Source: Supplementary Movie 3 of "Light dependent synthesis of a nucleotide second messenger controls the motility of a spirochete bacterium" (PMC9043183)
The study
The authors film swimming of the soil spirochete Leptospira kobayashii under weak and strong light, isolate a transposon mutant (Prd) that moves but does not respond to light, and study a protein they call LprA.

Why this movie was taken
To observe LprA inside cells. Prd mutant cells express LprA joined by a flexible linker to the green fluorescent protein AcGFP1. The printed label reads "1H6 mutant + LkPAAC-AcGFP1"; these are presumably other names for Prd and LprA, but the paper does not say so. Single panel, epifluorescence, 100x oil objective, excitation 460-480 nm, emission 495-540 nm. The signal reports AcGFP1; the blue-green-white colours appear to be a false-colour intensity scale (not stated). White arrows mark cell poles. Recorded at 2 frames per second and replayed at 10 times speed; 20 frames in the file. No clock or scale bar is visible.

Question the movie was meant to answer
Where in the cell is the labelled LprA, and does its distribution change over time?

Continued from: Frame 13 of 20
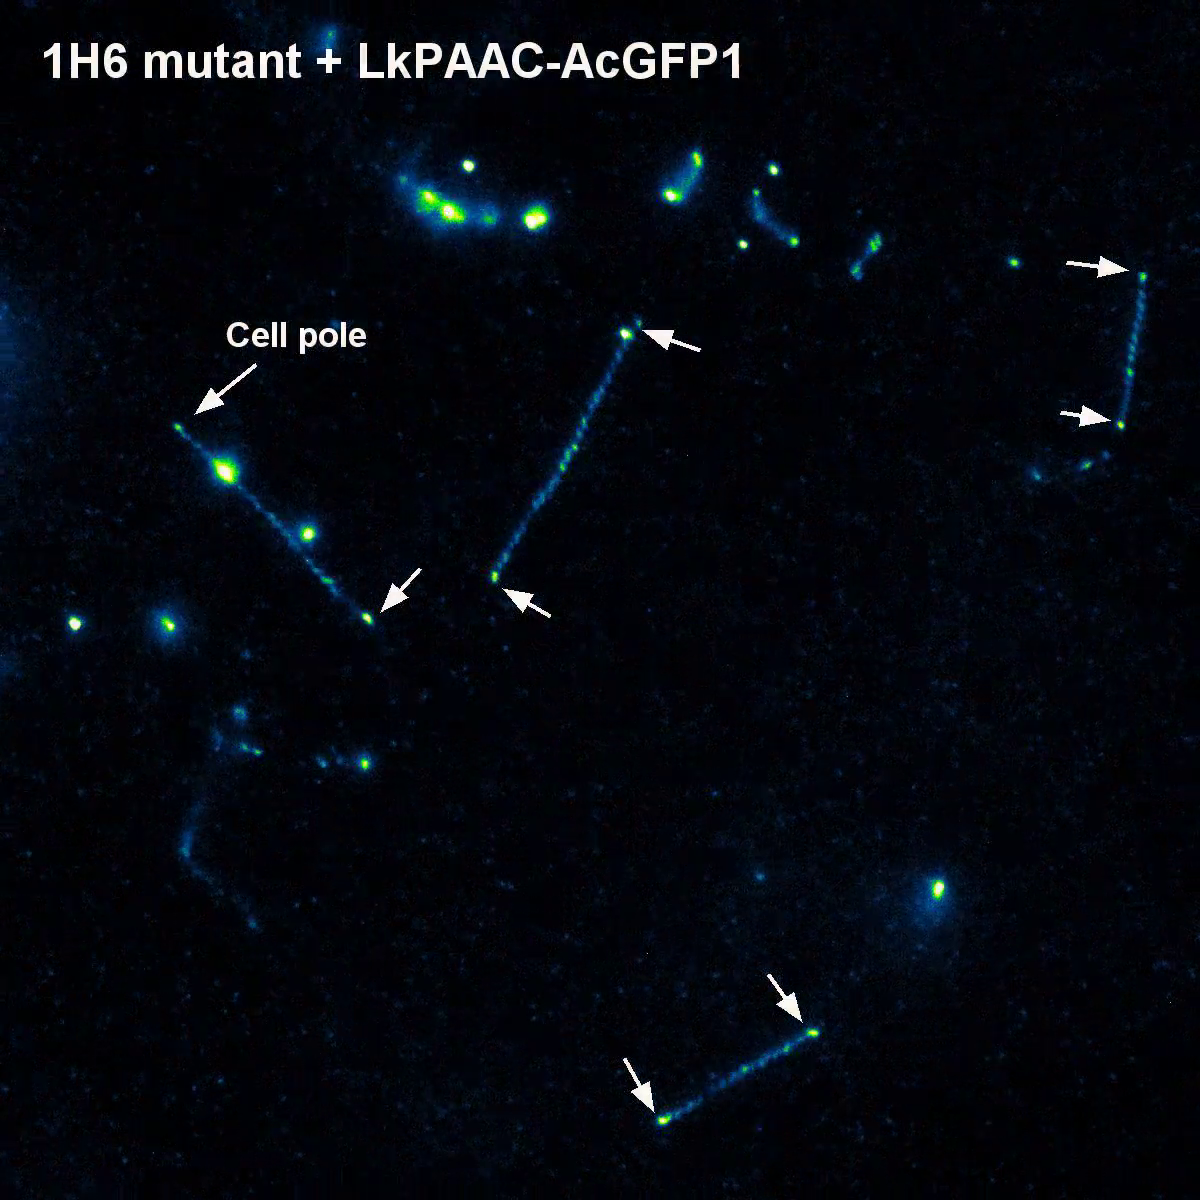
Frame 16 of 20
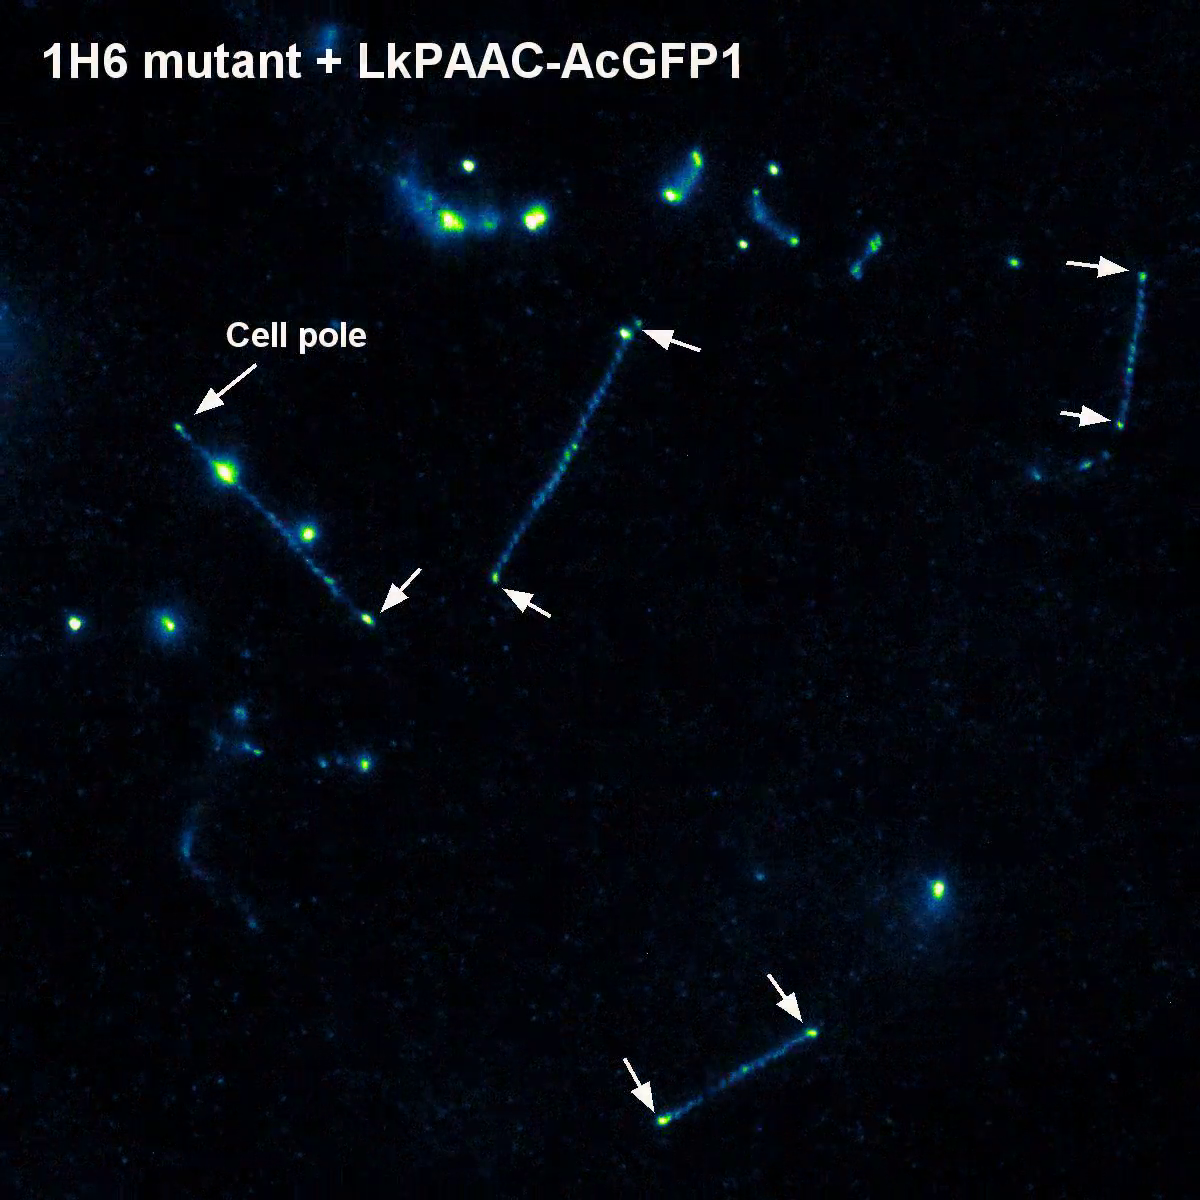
LprA-AcGFP1 is still displayed at the poles after another 1.5 seconds of blue excitation, with every main polar focus of the arrowed cells in place. This is weaker evidence for stability than the earlier frames, because compression now carries much of the dim picture over unchanged from one frame to the next. The clearest change at a pole is a loss: the rightmost cell's focus beside the unmarked fragment drops by about a fifth. A light response would not require LprA to move: if it is an adenylate cyclase as its name suggests, it could make cAMP where it sits. A molecule that small would probably diffuse the length of these cells within about a second. The movie reports only LprA's position, not its activity.

Along the bodies, the longest cell's mid-body beads thin to a close pair and the lowest cell keeps one clear bead, with no matching gain at the poles. Bleaching plus flicker still explains this best. The rightmost cell's off-centre bead disappears for one frame and returns weaker, so it is poorer evidence for a stable cluster than I suggested, whereas the leftmost cell's bead near its far pole persists.

In the tangle, one of two neighbouring bright spots drifts and then fades while the other stays, probably as the tethered cell tilts out of focus.

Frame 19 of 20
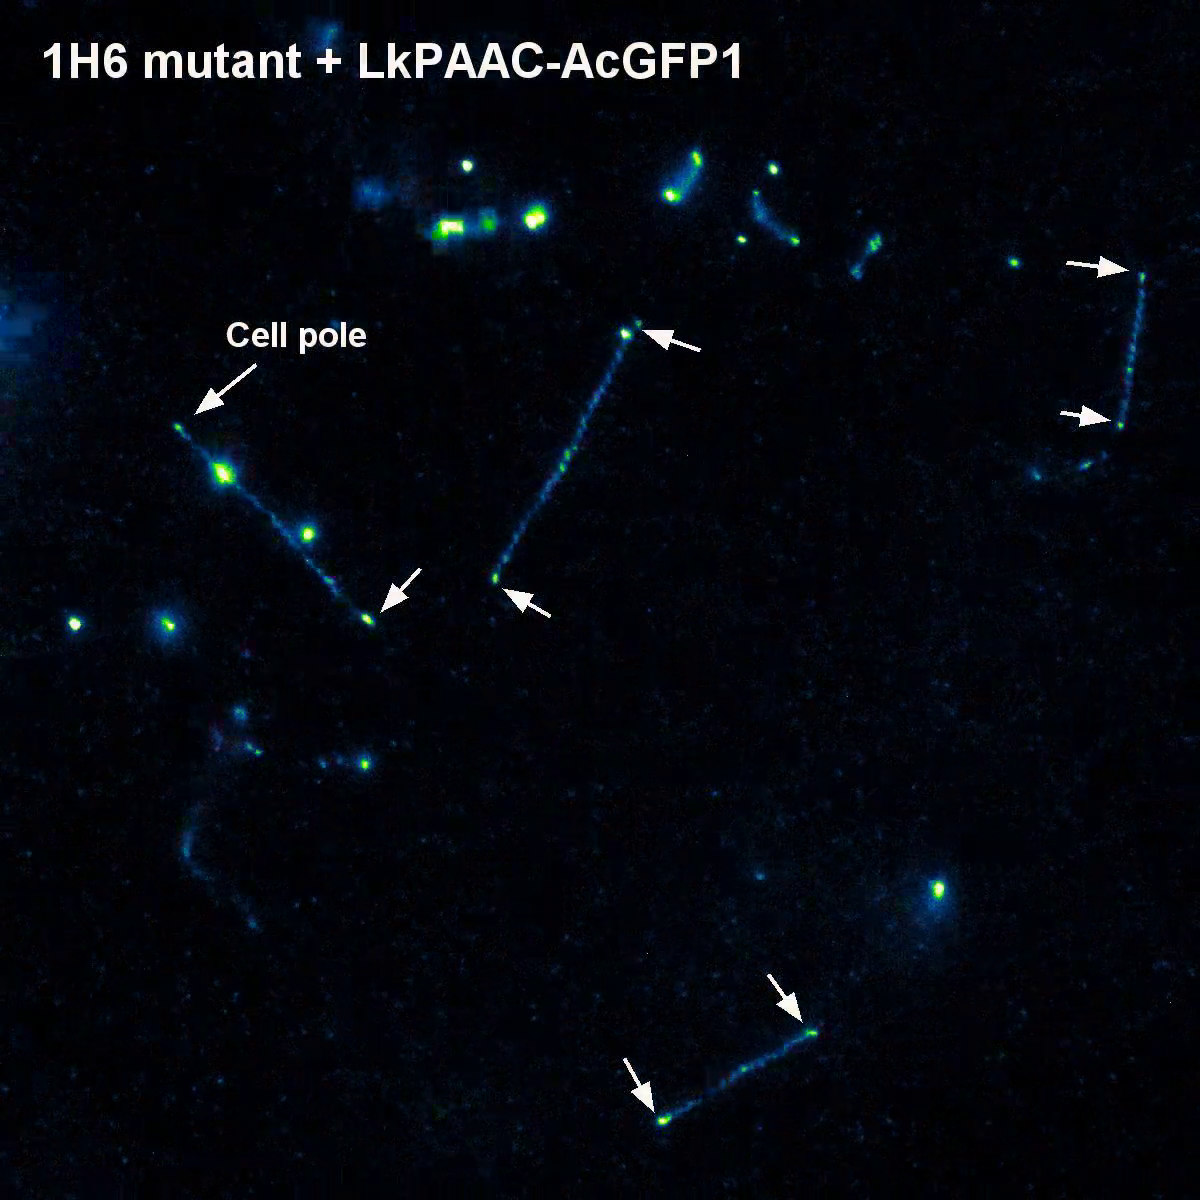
LprA-AcGFP1 is still displayed at the poles after about nine seconds of blue excitation, with every main polar focus of the arrowed cells in place. Compression has almost frozen the stationary cells over this last second, so slow changes in LprA could go unrecorded. Where the foci did update, they weakened: both poles of the rightmost cell and one pole of the lowest cell are dimmer, which fits bleaching. No accumulation at the poles is visible, although LprA could have relocated before filming began. The polar position places much of the protein near where *Leptospira* anchors its flagellar motors, but no motor is labelled here, so a direct link remains a guess.

Along the bodies, LprA-AcGFP1 still shows faint beading. The longest cell's close mid-body pair becomes a slightly wider one as a different coil turn brightens, which could reflect mobile LprA or flicker. Other beads that look unchanged, such as the weak ones in the rightmost and lowest cells, say little about whether LprA is held there.

In the tangle, the blurred arm fades next to the clump, leaving a hazy patch farther out, probably as the tethered cell's middle leaves focus.

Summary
*Leptospira* swims by turning two periplasmic flagella, each driven by a motor near one pole. LprA's printed name suggests that light switches on its synthesis of cAMP, which could carry a signal to both motors. Activity and cAMP are not measured here.

At 0 s, LprA-AcGFP1 lines all four arrowed cells as beads, with foci at or near the poles. Every main polar focus persists through the recording, so something probably retains the protein there. The bodies fade from the start, losing about 16-30% of their displayed brightness by 3 s and 25-40% by 6 s, while individual beads flicker. Several polar foci fade too, none gains, and unmarked cells and the background also dim, so photobleaching is the likeliest cause. The beads repeat at almost the same spacing in all four cells, about 22 times along the longest. The number fits single turns of a coil with a pitch near 0.6 µm (PMC5892894). The rows stay in register, so the arrowed cells are probably stuck and not rolling, while a probably tethered unmarked cell swings and bends.

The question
Labelled LprA is concentrated at or near both poles, with weaker, beaded signal along the body. The movie answers the location question clearly at this level for the four arrowed cells, as frames 1, 4, 10 and 13 all show. It answers the question of change only partly. The polar pattern is stable for about 6 s (frames 1-13), while body signal fluctuates and fades without visible net movement to the poles. Frames 14-19 show the same pattern, but compression carries most of the still picture forward, so they add little independent evidence. Bleaching, the saturated brightest foci and the dim body signal hide small shifts or molecular exchange. There is no unlit period, free AcGFP1 control, motor marker or membrane marker, so light dependence, motor association and true body clusters remain unresolved.

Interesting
First, the longest cell's brighter focus at one end lies inside a fainter outer spot (frames 1-13), separated by a little more than one coil turn. LprA could sit at a subterminal site, perhaps the motor. Alternatively, a bent tip could create two spots, since this species has hook-shaped ends (PMC8582313). Confidence is low, with one clear example. A labelled motor protein and an outer-membrane dye would distinguish these.

Second, the two poles of a cell can differ in brightness, notably in the longest and leftmost cells but little in the lowest. Old and new poles may hold different amounts of LprA, although tilt or focus could do this. Confidence is low to moderate. Following cells through division, with focal stacks, would test it.

Third, some coil turns are brighter than their neighbours for seconds: one in the longest cell through frames 1-9, and one off-centre in the rightmost cell through frames 8-13. Coiling alone should make turns similar, so LprA may be unevenly spread or clustered on top of the coil pattern. Focus differences or attached material could do the same. Confidence is low. A free AcGFP1 control would show what the coil alone looks like, and photobleaching recovery would measure exchange.

